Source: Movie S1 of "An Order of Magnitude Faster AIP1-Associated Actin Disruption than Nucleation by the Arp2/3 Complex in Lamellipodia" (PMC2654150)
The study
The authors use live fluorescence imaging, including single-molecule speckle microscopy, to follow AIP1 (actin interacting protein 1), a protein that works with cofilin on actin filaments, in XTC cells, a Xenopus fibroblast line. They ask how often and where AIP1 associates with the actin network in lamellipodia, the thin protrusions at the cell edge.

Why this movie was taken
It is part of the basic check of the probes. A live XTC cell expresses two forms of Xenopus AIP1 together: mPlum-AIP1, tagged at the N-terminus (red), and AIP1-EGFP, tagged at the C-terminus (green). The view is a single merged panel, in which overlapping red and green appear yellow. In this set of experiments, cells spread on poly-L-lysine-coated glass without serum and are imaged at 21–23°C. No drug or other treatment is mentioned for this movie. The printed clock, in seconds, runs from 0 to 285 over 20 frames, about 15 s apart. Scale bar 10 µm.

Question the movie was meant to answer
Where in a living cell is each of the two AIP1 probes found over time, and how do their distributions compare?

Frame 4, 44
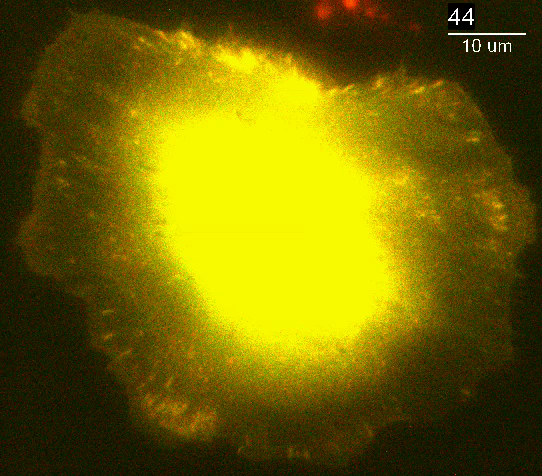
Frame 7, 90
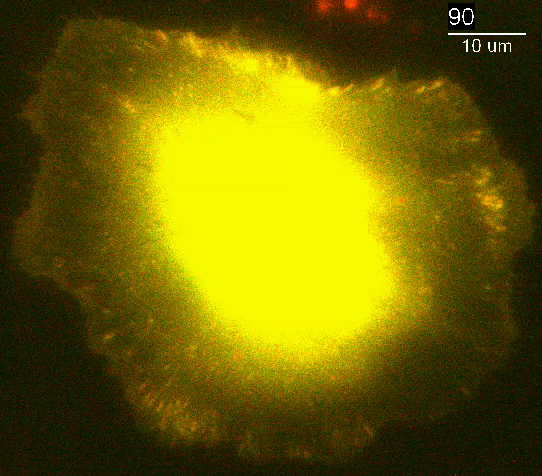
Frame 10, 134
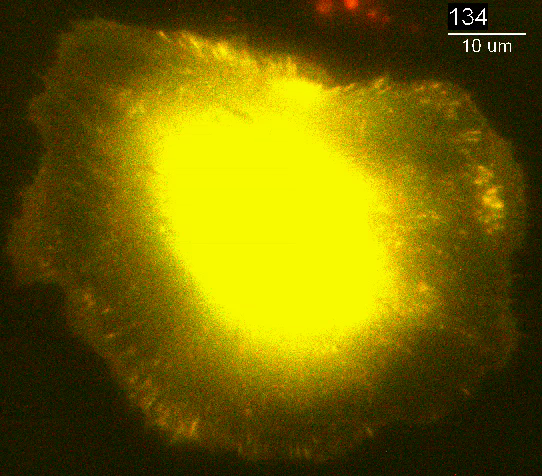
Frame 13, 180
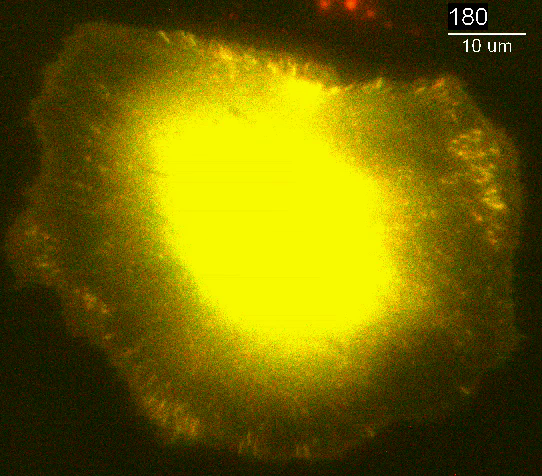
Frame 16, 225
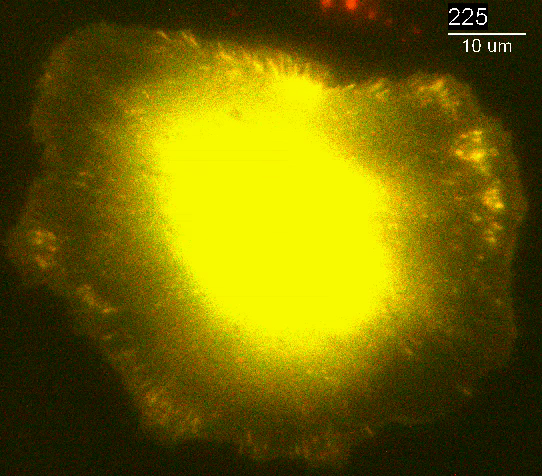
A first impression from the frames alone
Protrusion, then AIP1 streak assembly, appears to travel sideways along the margin as a slow two-phase wave. Seen: the edge reaches its outermost point first beside the cluster (about 44-59 s), then beside the pair (about 134 s), then at the corner (about 180 s). AIP1 streaks build up in the same order: cluster (about 75-134 s), arc (149-225 s), corner patch (225-285 s). Each site lights up roughly a minute or more after its edge advanced. The sites lie several micrometres apart, which implies lateral spread of very roughly 0.1 µm/s if they are causally linked. Known: lateral protrusion waves occur in spreading cells, and cofilin/AIP1 prefer aged filaments. Inference: a wave of assembly may be followed by delayed maturation of bundles that recruit AIP1. The earlier notes treat these sites as independent. With only three sites and one pass, chance ordering is possible.

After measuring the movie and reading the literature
Edge push travels sideways; AIP1 patches follow unevenly
Once, along one side of one spreading frog cell, a push of the edge moved sideways at about a tenth of a micrometre per second; patches of the actin-disassembly protein AIP1 lit up in roughly the same order, but in jumps, with no fixed delay, and the strongest push elsewhere left no patch.

What cannot be tested comes first. There is one cell, one sideways passage and no actin, adhesion or cofilin marker; the other three movies lack either AIP1 or a wide enough margin. The shuffle test of the wave gave p = 0.066 for a selected interval and 0.16 for the whole movie.

Within that limit, the edge part of the observation is visible. A kymograph along the margin has a diagonal band of advance: 30 s beside the cluster, 120 s near the arc, 195 s towards the corner, about 0.10 µm/s, at all three edge thresholds. Two stated times are off: the edge beside the arc is outermost at 180-225 s, not 134 s, and the corner at about 210 s.

AIP1 streaks light in the stated order at 3 of 3 sites, in both colours and without saturation: 75-105 s, 180-195 s, 210-225 s. They do not sweep. The cluster rises almost together, then there is a jump.

The claimed one-minute delay fails. Lags are 0-15 s in the upper cluster, 30-75 s at the other sites in the sector, 90-105 s on the left margin, and the cluster's second protrusion has none. A perimeter-wide search found 10 protrusions and 11 streak rises; 3 of 7 followable protrusions had a rise 45-105 s later, and the strongest had none. Two rises occurred with little edge advance.

There is nevertheless an association: streak level follows edge position with r = 0.44, against a spatial-shift null maximum of 0.29 and -0.13 for the time-reversed edge.

My reading is a laterally spreading protrusion with AIP1 accumulating at discrete sites at the lamellipodium base. The source paper states that AIP1 is enriched in F-actin clusters there and cites local mDia1 nucleation. Figs 1C and S1 show AIP1 streaks or clusters near the rim. That these streaks are the same clusters, that protrusion causes them and that they are ageing bundles are inferences. I found no timing or lateral travel in the passages and figures read.

Lateral travel of edge activity in spreading fibroblasts is established: Dubin-Thaler et al. report 0.38 µm/s, slowing with time. What is left as possibly new is the AIP1 timing behind one such passage, not found in the searches made. It is a new case of a known kind, and a weak one.

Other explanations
1. Independent local protrusion cycles whose order looks like a wave (about 27%). For: one pass, p 0.066-0.16, similar scores in other windows, restart beside the cluster at 210-285 s. Against: a near-continuous ridge over 15-20 µm.
2. Fixed sites brightening without causal link to the edge (about 10%). For: stepwise rise, faint earlier streaks at the arc and corner, zero-lag second pulse, rises at 99.5 and 105.5 µm with little advance. Against: edge-streak association above the shift null.
3. The proposed two-phase wave with a fixed maturation delay (<5%). For: 45-75 s at three sites. Against: 0-15 s in the upper cluster, none in the second pulse, 90-105 s on the left, 4 of 7 protrusions without a rise at 45-105 s.
4. Artefact: drift, focus, bleaching, saturation, cytoplasm entering the window (<3%). Against: a check stability, both channels agree, <=1% saturation, discrete streaks in the line kymographs.

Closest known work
Nearest opened: PMC2581916 (passages), Dubin-Thaler 2008. Spreading fibroblasts; regions of periodic contraction move laterally at 0.38 µm/s, sometimes 90-100 µm around the cell, slowing and losing coherence with time. Same: lateral travel of edge activity in spreading fibroblasts. Differs: contraction cycles of about 18 s, other cells, no AIP1. Left as new: only the timing of AIP1 streaks behind one such passage. It cites Döbereiner 2006 on lateral waves (not opened).
PMC2654150 (source, opened): same base clusters; no timing.
PMC7380942 (passages): Rho/Rac waves from front to rear; no AIP1.
PMC5923236 (passages): cites Döbereiner 2006 and Barnhart 2017, neither opened.
PMC3206032, PMC4443854 (abstracts only): adhesive F-actin waves; ordered coronin-cofilin-AIP1 in vitro.
Searches did not return an XTC excitable-actin paper I looked for, so coverage is limited.

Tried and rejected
Threshold 62 caught background halo; 82/92/102 were used. A whole-movie peak-velocity fit mixed in the second protrusion (Spearman -0.46); restricting to earlier times was chosen after seeing the kymograph. The wave score against shuffles did not reach 0.05. A fixed one-minute delay was rejected. Bleaching, drift, saturation and repeated frames were rejected as causes. Arc 170-200 µm and the contour start segment poorly and were excluded. Event thresholds in a check (0.9 µm/min; 9 units/min) were set once, not tuned; other thresholds would change the counts.

